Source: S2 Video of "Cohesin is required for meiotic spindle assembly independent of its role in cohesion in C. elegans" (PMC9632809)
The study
The authors image meiotic embryos inside living, anaesthetised C. elegans hermaphrodites. They use mutants affecting cohesin, the complex that holds sister chromatids together, to ask how the state of the chromosomes relates to the form of the female meiotic spindle, which is built without centrosomes.

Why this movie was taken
It shows a mutant lacking REC-8, a meiosis-specific cohesin subunit. Earlier work indicated that these embryos enter meiosis I with 12 univalents (pairs of sister chromatids) instead of the 6 bivalents of wild type, and suggested that they enter meiosis II with separated sister chromatids. Green is mNeonGreen::tubulin (microtubules); red is mCherry::histone H2b (chromosomes). Single panel, single focal plane, spinning disk confocal, focus adjusted by hand during filming. The methods give 15 s between image pairs and 65 nm pixels; no clock or scale bar is visible in the frames supplied. The caption gives the period as metaphase I through anaphase II.

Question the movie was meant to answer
In this mutant, what shape do the microtubules take around the chromosomes in each meiotic division, and what do the chromosomes do?

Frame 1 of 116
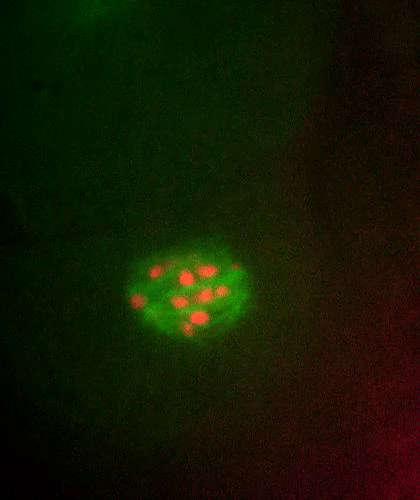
The system is a fertilized C. elegans egg completing female meiosis inside its mother, with a spindle built without centrosomes. In such oocytes, microtubules assemble around the chromosomes, and motors and crosslinkers gather them into two poles. Normally six bivalents line up, separase cuts cohesin between homologs at anaphase I, and cohesin protected near the sister contacts holds sisters together until anaphase II. Each division expels one chromosome set into a polar body. Without REC-8, homologs are not joined by crossovers, and the sister pairs of meiosis I are thought to be held by other cohesins that contain COH-3/4. The experiment asks whether a spindle can become bipolar on univalents, and then on single chromatids in meiosis II.

Now the egg is in meiosis I, before any segregation. About ten separate histone-marked bodies lie in this one plane, too many for six bivalents and consistent with 12 univalents, some probably out of focus. Tubulin already forms a compact, rounded body of fibres running between and around them, many roughly parallel along one oblique axis and denser toward its two ends, which suggests bipolar order. The univalents are scattered through it rather than gathered on one plate, so alignment is either incomplete or poor in this mutant; one frame cannot say which.

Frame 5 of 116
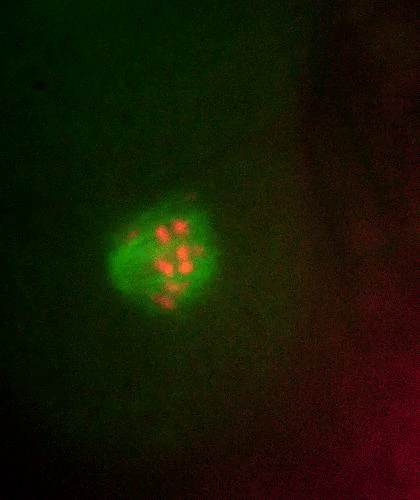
The univalents are congressing. Over about a minute, bodies that were spread through the spindle draw into a loose band across its middle, roughly perpendicular to the fibres. The earlier scatter was therefore at least partly unfinished alignment. Tubulin gathers into a dense focus at one end, then spreads into a broader cap with fibres fanning toward the chromosomes, while the opposite end stays more diffuse. This strengthens the case for a bipolar spindle built on univalents.

In wild-type oocytes, microtubules run along the sides of chromosomes and plus-end-directed motors such as KLP-19 help centre them; similar forces probably act here. If COH-3/4 cohesin holds the sisters together, each univalent could offer two sides to opposite poles and balance at the middle.

The band is still ragged. Bodies near the periphery dim without clearly joining it, and changing focus could explain that. No chromosome sets have separated. The spindle looks slightly shorter, but tilt could account for this, so it does not yet signal anaphase.

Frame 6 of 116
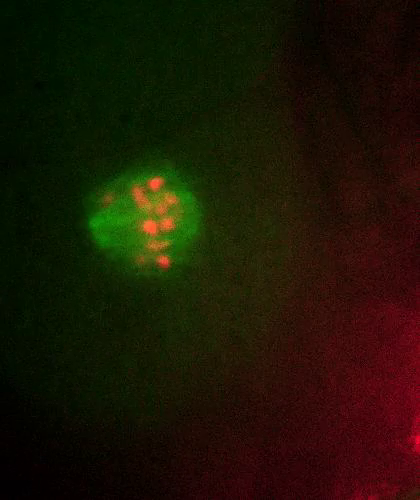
The spindle holds its bipolar metaphase I form, and its poles are unequal in this plane. In 15 s the microtubules at one end draw from a broad cap into a narrow tip, with a second bundle ending beside it, while the opposite end stays a wide, curved cap. Bundles that are not yet merged into one pole could explain this, but so could a different slice through a tilted spindle, and the earlier focus-to-cap change may have the same cause.

About ten histone-marked bodies remain distinct in a ragged, two-deep band, which adds support for 12 univalents. One of them is stretched along the spindle axis, as expected if its sisters are being pulled toward opposite poles, although two overlapping univalents would look similar. Another still lies near the narrow pole, so congression is incomplete. The whole spindle has shifted with its arrangement largely intact, probably because the worm or embryo moved. No sets have separated, so anaphase has not begun.

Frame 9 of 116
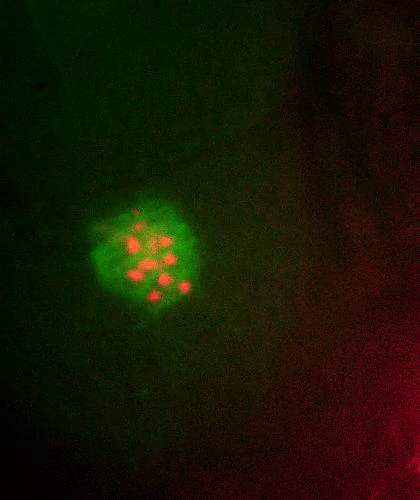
The spindle stays in metaphase I, with its univalents still in a band across the fibres, though a looser one. Over 45 s they open from a ragged column into a wider, loosely two-deep cluster whose spread along the fibres is still only about two thirds of its spread across them. Tubulin caps both sides and fills the gaps between them. This could be early separation or weak centring, but the bodies do not form two sets moving steadily apart, and an elongated one lies in the middle. More probably, the spindle is tilting or a different slice is in focus, so the plate is seen partly face-on. Because the band survives these changes of view, the congression described earlier is better supported.

The narrow pole tip broadens within the first 15 s and does not re-form, so that shape was not a lasting pole structure in this plane. The univalent near that pole brightens, then fades without visibly joining the others, probably by leaving focus. About ten bodies remain distinct, still fitting 12 univalents.

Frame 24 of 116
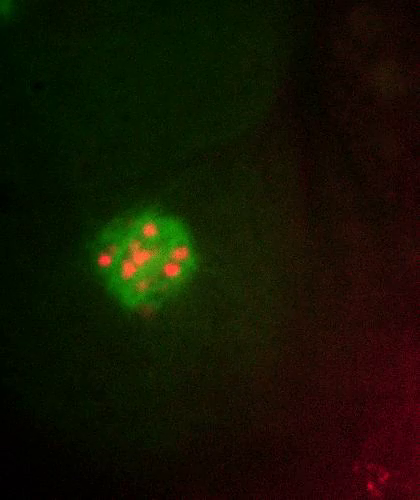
The egg remains in metaphase I for almost four more minutes, with its univalents still held inside one compact spindle and no two sets moving apart. For the first two and a half minutes they keep a loose, two-deep band across the oblique fibres, spread along them only about 60 to 80% as far as across. Plate and fibres tilt together in this view, as expected if the spindle is turning. The congression inferred earlier therefore produced a loose metaphase plate, though never a tight one. In the last minute the band opens until the univalents are spread about equally both ways. Weak centring of univalents could explain this, as could a plate rolling through the focal plane. One univalent stays at the spindle's edge through most of the interval, while another at the opposite edge fades.

Tubulin keeps a nearly round outline, slightly smaller by the end, with fibres running obliquely between the chromosomes. That axis still fits bipolar order, though neither pole is sharply focused here. In wild type, the spindle shortens and rotates before anaphase, but so small a change cannot establish that here. Only about eight bodies are clear now, most likely because others are out of focus.

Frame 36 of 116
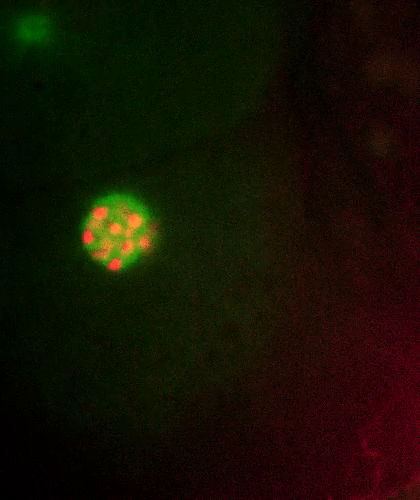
The meiosis I spindle is contracting, probably as the egg approaches anaphase I. Over three minutes its tubulin outline shrinks by about a quarter in diameter, mostly in the first two, becoming denser and smoother as the oblique fibres blur together. This supports the slight shrinkage I suspected earlier. In wild type, APC/C activation triggers shortening and then dynein-dependent rotation toward the cortex. Similar changes could produce this compact, round profile, especially if the spindle is now viewed partly along its axis, though refocusing may contribute.

The univalents crowd together but stay separate, with about ten visible. Midway, several lengthen in the plane, perhaps because sisters are being pulled apart or because univalents have turned or overlap; by the end most look rounder. No two sets are resolved, although segregation along the line of sight could be hidden. In the last 30 s the spindle shifts by about 2 µm relative to the surrounding tissue and comes to lie against the egg's boundary with its neighbour, while that boundary barely moves. The spindle is therefore moving through the cytoplasm to the cortex seen in this plane, the position from which a polar body can be expelled.

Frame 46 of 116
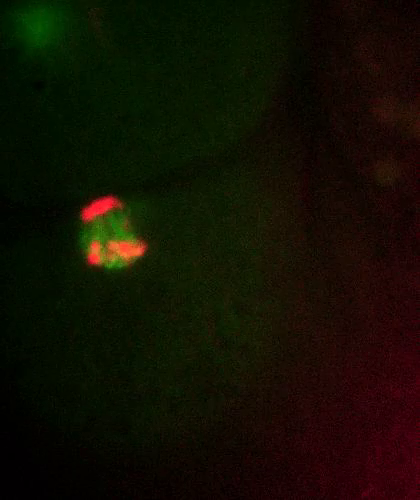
The egg is in anaphase I: within about 75 s the scattered univalents resolve into two histone-marked groups, which then move apart, with the widest gap opening in the last 30 s. The outer group lies against the egg's boundary with its neighbour, where a polar body would form, so the spindle axis now points roughly toward the cortex. This supports the suspected rotation. Rotation may also have brought separation already under way into view, so anaphase onset could be earlier than it appears.

Tubulin is now mostly fibres between the groups, with a thin cap left behind the inner one. In wild type, pole microtubules are lost while microtubules between chromosomes lengthen and push the sets apart; the same is probably happening here. Two sets would fit sisters separating from bioriented univalents, but histone alone cannot distinguish that from whole univalents segregating. The inner group looks larger, through unequal segregation or focus, and faint histone signal between them could be a laggard.

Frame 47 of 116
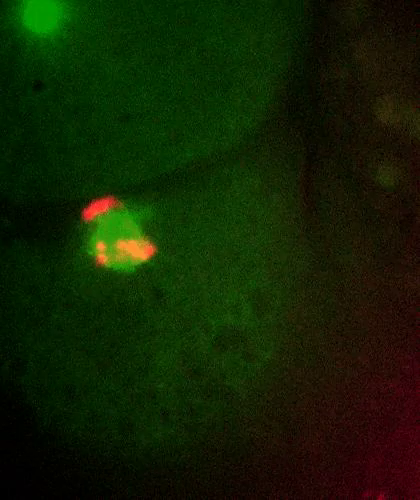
Anaphase I continues, and the two chromosome sets keep separating at about the pace of the previous 30 s, gaining roughly a quarter of a micrometre in these 15 s. The outer set stays against the egg's boundary, while the main inner set shifts sideways, so part of the gain may come from the spindle tilting.

Tubulin looks much denser between the sets, but the cytoplasm and the neighbouring embryo brighten too, so an imaging change explains at least part of this and I would not infer new microtubule assembly. What holds regardless is the arrangement: microtubules fill the space between the sets, a thin cap remains behind the inner set, and almost none covers the cortical face of the outer one. That fits a midzone that pushes the sets apart after most pole microtubules are lost. A faint tubulin extension beside the outer set may be peripheral spindle fibres made visible by the brightening.

Two small histone-marked bodies stay apart from the main inner mass, so that set has not gathered into one group. The possible laggard is no longer distinct, leaving its fate unknown.

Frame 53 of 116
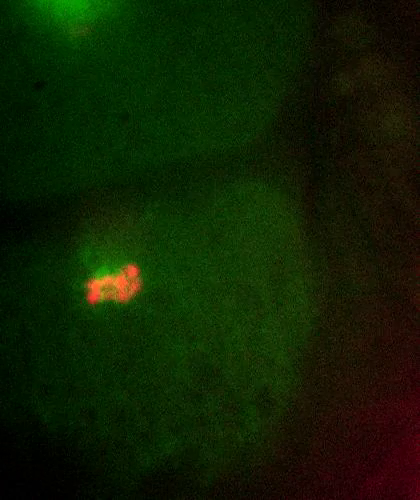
The egg probably remains in anaphase I. The loss of histone signal over the first 75 s is not loss of chromosomes: the inner set fades first, then the outer set blurs while tubulin stays bright, as expected if focus drifts onto the spindle's flank. That slice shows a dense midzone with short, ragged microtubule bundles projecting from its edges, supporting my reading of the earlier extension as peripheral fibres.

In the last 15 s refocusing recovers the inner set as a connected, lumpy band of bodies around a paler centre, deeper in the egg than before; the outer set is at most a faint haze near the boundary. The sets may have separated further, but the change of plane makes that distance unreliable. The two outlying bodies can no longer be told apart from this group and may have joined it.

Residual tubulin lies among these chromosomes and on their cortical side, with almost none behind them, so the inner cap may have disassembled. The midzone's sudden dimming is probably mostly focus.

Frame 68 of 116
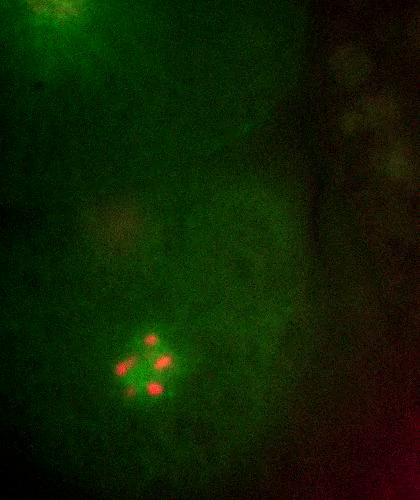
The egg leaves anaphase I and begins meiosis II, with new microtubules assembling around the retained chromosomes. In the first 75 s the inner set moves deeper into the cytoplasm, away from the outer set's faint haze, which stays near the boundary where a first polar body would form. Late anaphase pushing or cytoplasmic flow could drive this; extrusion itself is not visible.

As that movement slows, tubulin fills the gaps within the set, and over the next 45 s the compact band loosens into separate round bodies, mostly around the edge of a tubulin mass. Some tubulin I called residual may therefore have been early meiosis II assembly. About six bodies are clear at the end, others probably out of focus. Separated sister chromatids would fit, but histone cannot prove it.

Unlike in meiosis I, the microtubules form a diffuse mesh, without aligned fibres, evident poles or a plate. This could be immature assembly, an end-on view, or failure to organise poles around single chromatids.

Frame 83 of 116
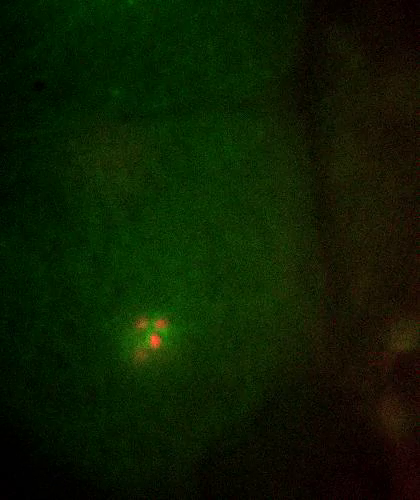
The egg remains in meiosis II, and its microtubules still have not built a recognisable bipolar spindle after almost four more minutes. Tubulin stays a diffuse mesh among and around the chromosomes, with no lasting parallel fibres or poles, so simple immaturity is now a weaker explanation. Microtubules evidently still assemble near chromatin; what seems to be missing is their sorting into two poles, perhaps because single chromatids cannot support it.

The chromosomes change arrangement repeatedly without forming a plate or two separating sets. Late on, several ring a tubulin-rich centre, which could be a metaphase rosette seen end-on, so hidden bipolarity is not excluded, but the ring does not persist in view. Seven or eight bodies are visible early on, more than my previous six. That fits sisters having separated at anaphase I, although unequal segregation of whole univalents could also give this number. The final drop to about four is probably focus, since the presumed polar-body haze and the neighbour's tubulin also fade.

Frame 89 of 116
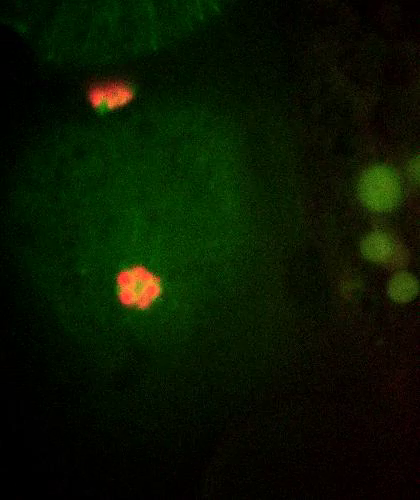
The meiosis II chromosomes are drawing together, while the outer meiosis I set now looks like a first polar body. Refocusing turns the presumed haze into a dense, lobed histone mass at the egg's edge, by the end largely outside its cytoplasm. This supports extrusion, though no membrane is marked. A small tubulin remnant on its inward face may be left from the anaphase I midzone.

Deeper in the egg, five or six bodies first surround a tubulin-rich centre; by the end about seven form a slightly smaller, crowded ring. The surrounding tubulin mesh shrinks almost to the chromosomes' outline, with some left inside. This could be a contraction like that before anaphase I, but focus and brightness also change. The returning ring makes an end-on rosette more plausible, yet poles remain undetected and no sets separate.

The cluster keeps its distance from the polar body, so its apparent shift mostly reflects whole-embryo movement. In wild type the meiosis II spindle sits near the cortex; here it lies deep in this plane.

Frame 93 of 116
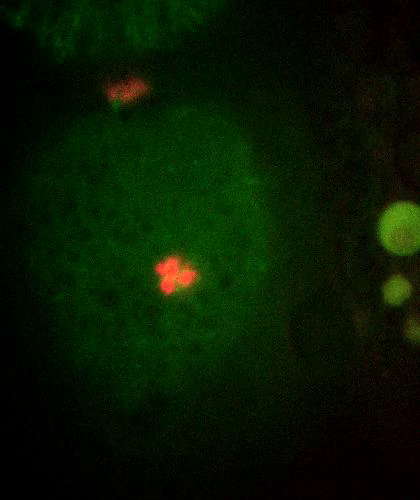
The egg is still in meiosis II, and its chromosomes stay in one tight cluster as the surrounding microtubules become sparse. Over this minute the ring opens on one side within 15 s, with tubulin still inside and beside it, then gives way to three separate bodies and finally to a compact group of three or four lobes. Focus explains much of this: the cluster dims and recovers while the polar body first stays bright, then fades. The lower count is therefore not chromosome loss or fusion, and the ring is still not a proven metaphase rosette.

By the end only a faint tubulin fringe remains, with some signal between the lobes. Microtubules may be disassembling as the egg nears meiotic exit, or this slice may miss the denser mesh. If contraction marks anaphase II onset, no segregation has followed: there are no two sets, aligned fibres or midzone here, though separation along the line of sight could be hidden. The cluster remains equally far from the polar body.

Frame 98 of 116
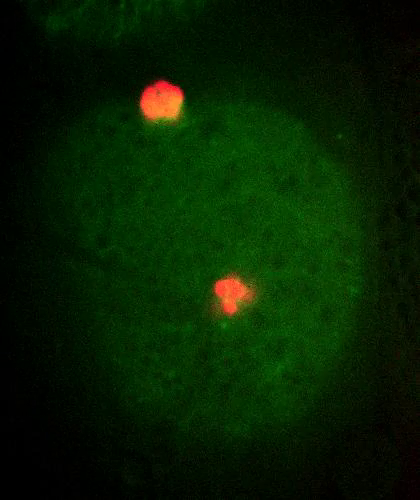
The egg keeps all its visible meiosis II chromosomes in one tight cluster, and the loss of spindle microtubules now looks real. The cluster passes through different focal levels over these 75 s, dimming and then returning as a bright four-lobed mass, yet no level shows more than a faint tubulin fringe. That weakens my suggestion that one slice merely missed a denser mesh. Probably the spindle is disassembling as the egg approaches or passes through anaphase II, without a midzone to push chromatids apart. Still no two sets separate, although motion along the line of sight remains possible. The shifting lobes are more likely chromosomes changing level or packing than fusing.

In the last 15 s, refocusing shows the first polar body as a rounded, histone-filled body with a tubulin crescent on its egg-facing side, probably leftover midzone. This strengthens the case for meiosis I extrusion. The cluster lies away from every egg edge visible in this plane, but cortex just above or below it would not be seen, so its distance from the place where a second polar body would form is unknown.

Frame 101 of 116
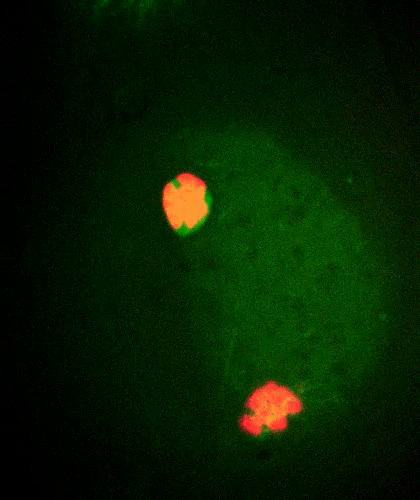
The egg still holds its meiosis II chromosomes as one mass, supporting a failure to segregate. Over these 45 s the cluster first dims to two or three lobes, then refocusing in the last 15 s reveals a broader, connected mass of about five or six lobes. The earlier four lobes were therefore an incomplete slice, and this is probably not decondensation or chromosome gain. Even with the chromosomes sharp, tubulin shows only weakly within and beside them, with no poles or midzone, which strengthens the case for spindle disassembly. A few faint fibres nearby could be cytoplasmic or cortical microtubules.

The new plane cuts a much smaller part of the egg, probably nearer its surface, and the cluster lies at the edge of that profile. It may therefore lie just beneath cortex that was above or below the earlier planes. The polar body keeps its peripheral tubulin, and the slightly wider gap to the cluster could reflect tilt.

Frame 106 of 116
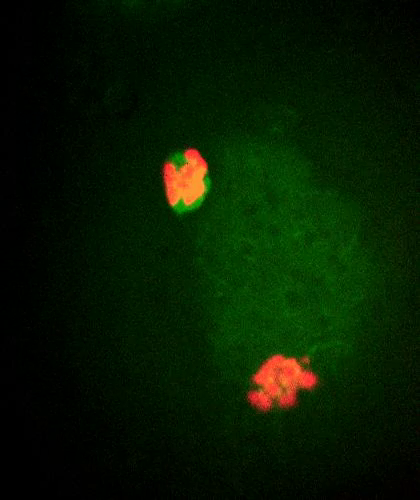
The egg still shows no second segregation: over these 75 s its chromosomes stay together as one condensed, lobed mass, at an unchanged distance from the first polar body. The two shift together, so the egg or worm is moving. The lobes become clearer and gaps open in the middle, probably through focus, though slight loosening is possible. Still-distinct lobes argue against chromosomes having fused or begun the decondensation that precedes pronucleus formation.

A small histone-marked body beside the mass, barely detectable at first, becomes clear without moving away. It is more likely a chromatid, or the edge of one, entering the plane than a segregating chromosome.

Tubulin remains weak among the chromosomes, with no poles or midzone. Faint fibres near the small body and in the cytoplasm differ from frame to frame, as expected for dynamic cortical microtubules in a plane near the egg surface; a spindle remnant is possible. In the polar body, bright tubulin fills notches between histone lobes, so its leftover microtubules persist while the egg's meiosis II spindle does not.

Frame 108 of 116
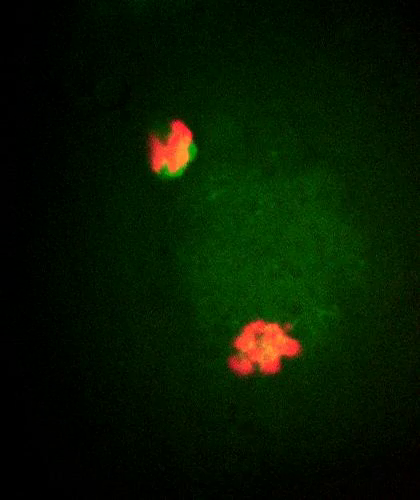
The egg still shows no meiosis II segregation. Over these 30 s its chromosomes keep nearly the same lobed arrangement, but the whole pattern becomes about 8% wider, with lobes and gaps spreading evenly. Slight loosening or flattening of the cluster would do this, as would a deeper slice through a domed mass; brightness or blur alone should not spread the lobes. The small histone-marked body stays beside the mass without gaining distance. That makes a chromatid being pulled toward a pole less likely, and a loosely attached chromatid, or the visible edge of one, more likely. The mass and the first polar body move together with little change in spacing, so the embryo or worm is shifting.

A few faint tubulin fibres lie just beyond the small body at the start, shrink to little more than a spot, then reappear at about the same place. I described such fibres as varying from frame to frame, but this recurrence leaves a sparse spindle remnant slightly more plausible; cortical microtubules could still explain them. They form no pole or midzone.

The polar body's tubulin dims as its histone edge blurs, so focus drift probably accounts for that rather than microtubule loss.

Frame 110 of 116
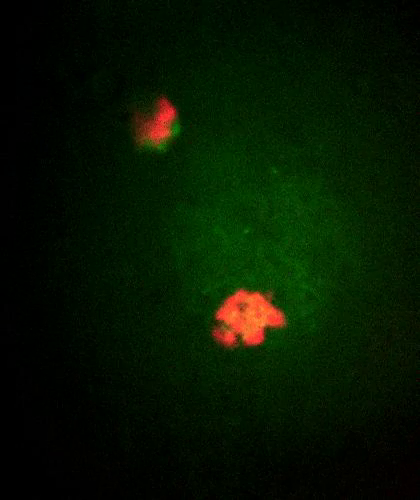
The egg still keeps its meiosis II chromosomes together without segregating them. Over these 30 s the lobed mass keeps its pattern while widening by a further 4% or so, and the gap near its edge facing the polar body stays open, so slow loosening or flattening remains possible. It holds its distance from the first polar body while both shift together, and the small histone-marked body fades slightly in place instead of moving off. One edge lobe looks dimmer and more set apart, but it gains no real distance and is probably slipping out of focus.

Midway, a short tubulin streak lies beside the small body and a longer, curved one just beyond; 15 s later both have largely gone, leaving a faint haze and a few specks in the cytoplasm. Such brief fibres fit dynamic cortical microtubules better than the spindle remnant I had made slightly more plausible, though focus drift could also hide them. The polar body's histone and tubulin dim together, again pointing to focus. No pole or midzone forms around the egg's chromosomes.

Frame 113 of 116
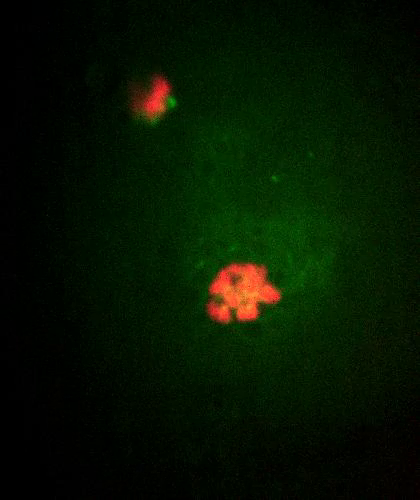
The egg still keeps its meiosis II chromosomes together: over these 45 s the mass keeps its pattern of lobes and nearly its distance from the first polar body, both shifting together as the embryo or worm moves. The pattern widens by about another 7%, evenly rather than into two groups, as a cluster loosening or flattening would, or one cut at a changing level. The edge lobe that looked dimmer and more set apart brightens again in place, so it was probably slipping out of focus rather than separating. The small histone-marked body steadily fills in against the mass until it can no longer be told apart. It was therefore more likely the edge of an attached chromatid than a loose one.

A short tubulin fibre appears beside the mass, on the side away from that small body, then breaks down to specks within 15 to 30 s. Its new position and short life again favour dynamic cortical microtubules over a spindle remnant. No poles or midzone form, so nothing visible could pull or push the chromatids apart. In the polar body, tubulin narrows to mainly one bright spot facing the egg, through focus or slow loss of leftover microtubules.

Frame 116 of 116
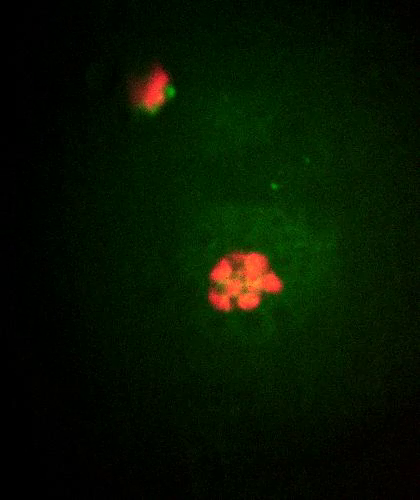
The movie ends with the egg's meiosis II chromosomes still unsegregated. Over these 45 s they keep the same lobe pattern and nearly the same distance from the first polar body, both shifting together. The mass widens slightly again and is now about a quarter wider than three minutes ago, with clearer gaps. It may be slowly loosening or flattening, perhaps against nearby cortex, though focus drift could contribute; the sharp lobes give no sign of pronuclear decondensation. Tubulin remains weak among them, and faint fibres nearby come and go without forming poles or a midzone.

Two tubulin specks persist throughout and drift slightly toward the chromosomes as the mass and polar body shift the other way. They are therefore not all brief microtubule remnants, as I implied. They may be stable foci carried by cytoplasmic flow, though their identity is unknown. The polar body also keeps its tubulin spot.

Overall, microtubules organised well enough in meiosis I, probably as a bipolar spindle, to separate two sets. In meiosis II they made only a diffuse mesh that shrank and faded without visible segregation. Separated sister chromatids unable to support bipolarity could explain this, but histone signal alone cannot prove it.

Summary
*C. elegans* eggs build meiotic spindles without centrosomes: microtubules assemble near chromatin, and motors and crosslinkers sort them into poles. In this REC-8 mutant, about ten histone bodies in one plane at 0:00 fit 12 univalents held by other cohesins. Microtubules between them were partly aligned, and from about 1:00 to 4:30 the univalents lay in a loose band across the fibres, suggesting a bipolar meiosis I spindle with a poorly tightened plate. The spindle contracted by about a quarter and reached the egg's boundary by about 8:45. Two chromosome sets were resolved by about 9:45 and moved from about 2 to 3.5 µm apart by 12:00, with microtubules between them that probably pushed them apart. One set became what looks like a first polar body.

From about 14:30, microtubules reassembled around the retained chromosomes as a diffuse mesh. Until about 20:30 no lasting poles or plate appeared. Mesh and chromosomes then drew together by about 22:00, and the mesh had largely faded by about 23:00. The chromosomes stayed together and condensed until 28:45, without visible segregation; in the last three minutes their mass widened by about a quarter. Times assume 15 s per frame.

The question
Largely answered for microtubule form, less so for the chromosomes. In meiosis I, microtubules form a compact body with roughly parallel fibres and a loose chromosome band across them (frames 5–19), contract to a nearly round form (frame 36), and occupy the space between two separating chromosome sets (frames 40–49). This probably represents a bipolar spindle and working anaphase, although the poles were never consistently clear. In meiosis II, microtubules form a diffuse mesh (frames 59–83), which shrinks and becomes faint (frames 84–101) while the chromosomes stay together (frames 101–116). The study's companion movies support this reading: a control builds a bipolar spindle and separates two sets in both divisions, a spo-11 rec-8 mutant separates two sets only in meiosis I, and a mutant also lacking COH-3/4 shows a round mesh and one unseparated mass in its divisions. Other work reports that sisters in rec-8 mutants separate at anaphase I (PMC4174578), which would leave single chromatids in meiosis II. Here a single plane cannot exclude an end-on spindle or separation along the line of sight. Anaphase II timing has no independent marker, and histone cannot show whether the bodies are single chromatids.

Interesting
1. The polar body keeps bright tubulin while the egg's meiosis II microtubules fade (frames 98–116). It may be isolated from the egg's cell-cycle signals, or hold stabilised midzone remnants. I am fairly sure of persistence, unsure of cause. A membrane marker, midzone markers and tubulin photobleaching in wild type and mutant would test this.

2. The chromosomes stay together after most microtubules are gone, yet the mass slowly widens (frames 101–116). Chromatin adhesion, a confining envelope or residual microtubules might hold them; loosening, flattening against the cortex or a changing focal level might widen them. Clustering and the wider outline are clear; the mechanisms are guesses. Z-stacks with membrane, envelope and condensin markers, plus microtubule depolymerisation, would help.

3. The retained set moves inward after anaphase I, and meiosis II assembly begins well away from the polar body (frames 53–68). Anaphase pushing, cytoplasmic flow or weak cortical anchoring could explain this. Confidence is moderate, because refocusing obscures depth and cortex may lie above or below. Three-dimensional tracking with membrane and cytoplasmic-particle markers, against wild type, would distinguish these.

